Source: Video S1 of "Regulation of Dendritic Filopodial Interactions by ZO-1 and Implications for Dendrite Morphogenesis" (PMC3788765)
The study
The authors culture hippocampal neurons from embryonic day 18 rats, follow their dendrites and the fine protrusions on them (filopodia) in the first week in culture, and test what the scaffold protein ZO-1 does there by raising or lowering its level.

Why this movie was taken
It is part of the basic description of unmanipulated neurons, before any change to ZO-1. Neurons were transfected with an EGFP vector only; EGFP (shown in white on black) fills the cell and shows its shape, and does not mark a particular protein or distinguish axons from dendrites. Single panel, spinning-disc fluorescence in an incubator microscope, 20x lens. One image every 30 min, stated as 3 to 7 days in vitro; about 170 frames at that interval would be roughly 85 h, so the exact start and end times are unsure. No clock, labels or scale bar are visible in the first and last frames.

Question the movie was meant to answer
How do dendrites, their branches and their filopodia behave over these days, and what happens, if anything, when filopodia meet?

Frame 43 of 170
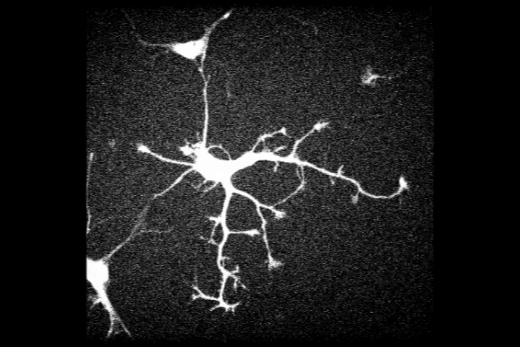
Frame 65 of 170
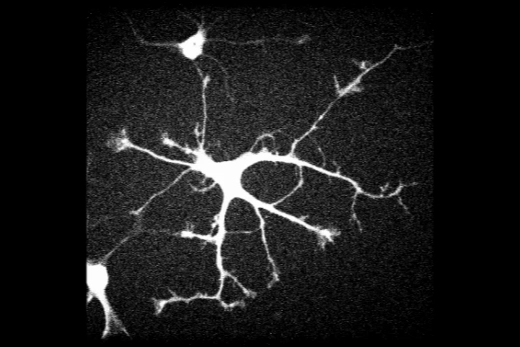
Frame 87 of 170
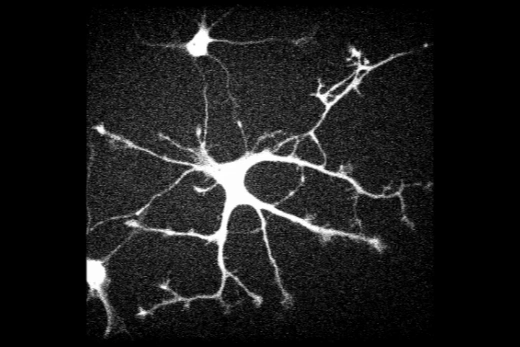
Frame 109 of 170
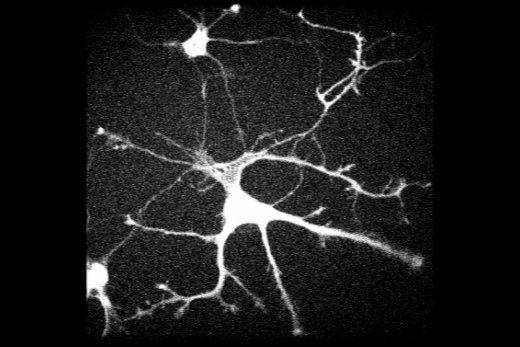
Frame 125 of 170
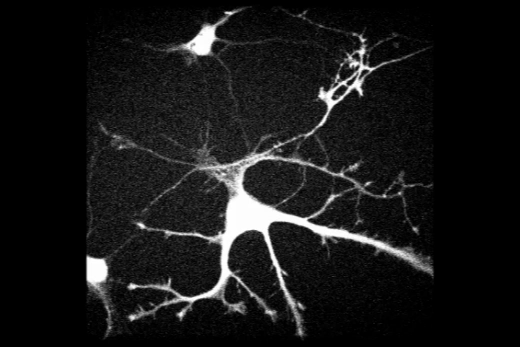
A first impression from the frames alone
The cell body moves into its own dendritic forks, so higher-order branches become primary dendrites. Seen: at frame 43 a short stem from the soma splits into the longest lower process and its sister, and the sister splits again farther out. By about frame 63 the first fork lies at the soma edge. By about frames 97-112 the bulk of the cell reaches the second fork, so three processes appear to leave the soma directly. The thick final trunk began as a side branch of the sister. Inference: a neuron could change its primary dendrite number and branch order by moving its soma through branch points rather than by sprouting. Static images would record this as new primary dendrites.

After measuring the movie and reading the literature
Cell body slides into its own branched processes
In one young neuron in a dish, out of five followed fully in view, the cell body moved nearly two body-widths along one of its processes and through two forks, so that side branches came to leave the cell body directly while several older processes were left behind on a shared stem.

The movement is real, but it is one cell: 1 of 5 neurons fully in view, and none of the other four movies shows a soma passing a fork. There is no nuclear marker and the soma is saturated, so whether the nucleus moved, and why, could not be tested.

What is seen: the central neuron's body stays almost still for 41 frames, then moves about 50 px, nearly two of its own widths, between frames 43 and 113, and remains there. Fixed marks argue against drift. The second fork stays within 4 px until the soma arrives, and a side branch of the lower trunk stays within 3 px. Neighbouring somata show no matching shift. The gap from soma edge to second fork shrinks from 41 px to nothing by frames 98-103, while the old site thins to a perforated sheet and the new site fills. The body went to this fork; the fork did not slide home.

Two points differ from the first description. The first fork is not a fixed point: its crotch is pushed outward from y=193 to 229, which also fits webbing between the arms. And the number of primary processes did not clearly rise. Three lower processes come to leave the soma directly, but older ones now join it through one trailing stem. Ring counts fall from six to four, or six to three, at moderate thresholds. At the strictest threshold they do not fall, so I claim only no clear net gain. The stem is 16-18 px wide, about half the body, and could be called tapered soma. Branch order changed on the leading side; the trailing-side demotion is the weaker half. The thick final trunk did begin as a side branch beyond the second fork.

One control, S2, shows a smaller soma shift into a process root; S3-S5 show little. They are about a third as long, so they say little about frequency.

The source paper uses this movie for dendrite protrusion and filopodial contacts. Its Discussion, the other passages read and Figs 1-4, S1 and S3 mark no soma movement. It does count primary dendrites at fixed times, where such movement could matter; that is inference.

The process is known. A newborn granule cell in slice culture moved its soma along the primary dendrite to the first branch point, giving two primary processes. Climbing CA1 neurons move the soma to successive branch points. This is therefore a clear single example of known somal translocation, seen in flat culture and through two forks.

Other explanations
1. Forks slide back into a stationary soma. Against: fork 2 and the side branch are fixed within 3-4 px, and the old site empties. About 0.03.
2. Stage drift. Against: no matching shift of landmarks or neighbours. About 0.01.
3. Root swelling and webbing of the forks, with cytoplasm redistributed while the nucleus stays. For: fork 1 crotch moves outward, soma broadens, stem stays 16-18 px wide, no nuclear marker. Against: the old site becomes a perforated sheet and the inscribed circle lies at the new site. About 0.12 for the cell body and more for the nucleus.
4. Saturation or display change. The large brightness change is near frames 41-42, before the event; three thresholds agree. About 0.02.
5. Passive pull by an unlabelled cell or by the growing thick process. This is a cause, compatible with the movement, and untested.

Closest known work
Nearest: PMC5335612 (Radic 2017, passages opened). A newborn granule cell in slice culture shows 'gradual translocation of the soma along the primary dendrite to the first branching point', with 'two primary processes' resulting. Same: soma reaches a fork and branches become primary. Different: slice, newborn granule cell, one fork, daily images.
PMC4408843 (review of Kitazawa 2014, passages opened): climbing CA1 neurons move the soma to the first branching point of the leading process, then the next. Same: successive forks. Different: migration in tissue on radial glia.
PMC4338060 (Wu 2015, passages opened): dissociated hippocampal neurons, 15 or 30 min intervals; dendrites form, retract and replace each other; no soma passage through forks in the passages read.
PMC11536041 (passages opened): axon-carrying dendrites arise by collateral or bifurcation of a precursor neurite; no soma movement in the passages read.
PMC3466444 (passages opened): describes somal translocation as movement of the nucleus into the primary neurite, and more primary neurites with fewer higher-order branches in Reelin-pathway mutants; not the same event.
Left as new: flat dissociated culture, two forks in one already multipolar cell, and the older processes left on a trailing stem.

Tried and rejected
Phase correlation of whole regions was noisy for the top neuron (up to 6 px), so fixed-landmark matching was used. The jump of the inscribed circle between frames 92 and 98 is partly the measure switching between two bulges; the centroid moves more gently (188 to 206), so no fast nuclear leap is claimed. A net fall in primary number was dropped because it fails at threshold 200. A ring around the old site to follow the older processes was too noisy early (15 crossings at frame 41) to count them and is not used. No micrometres are given: the movie has no scale bar. The first run of other-movie tracking failed and was repeated.

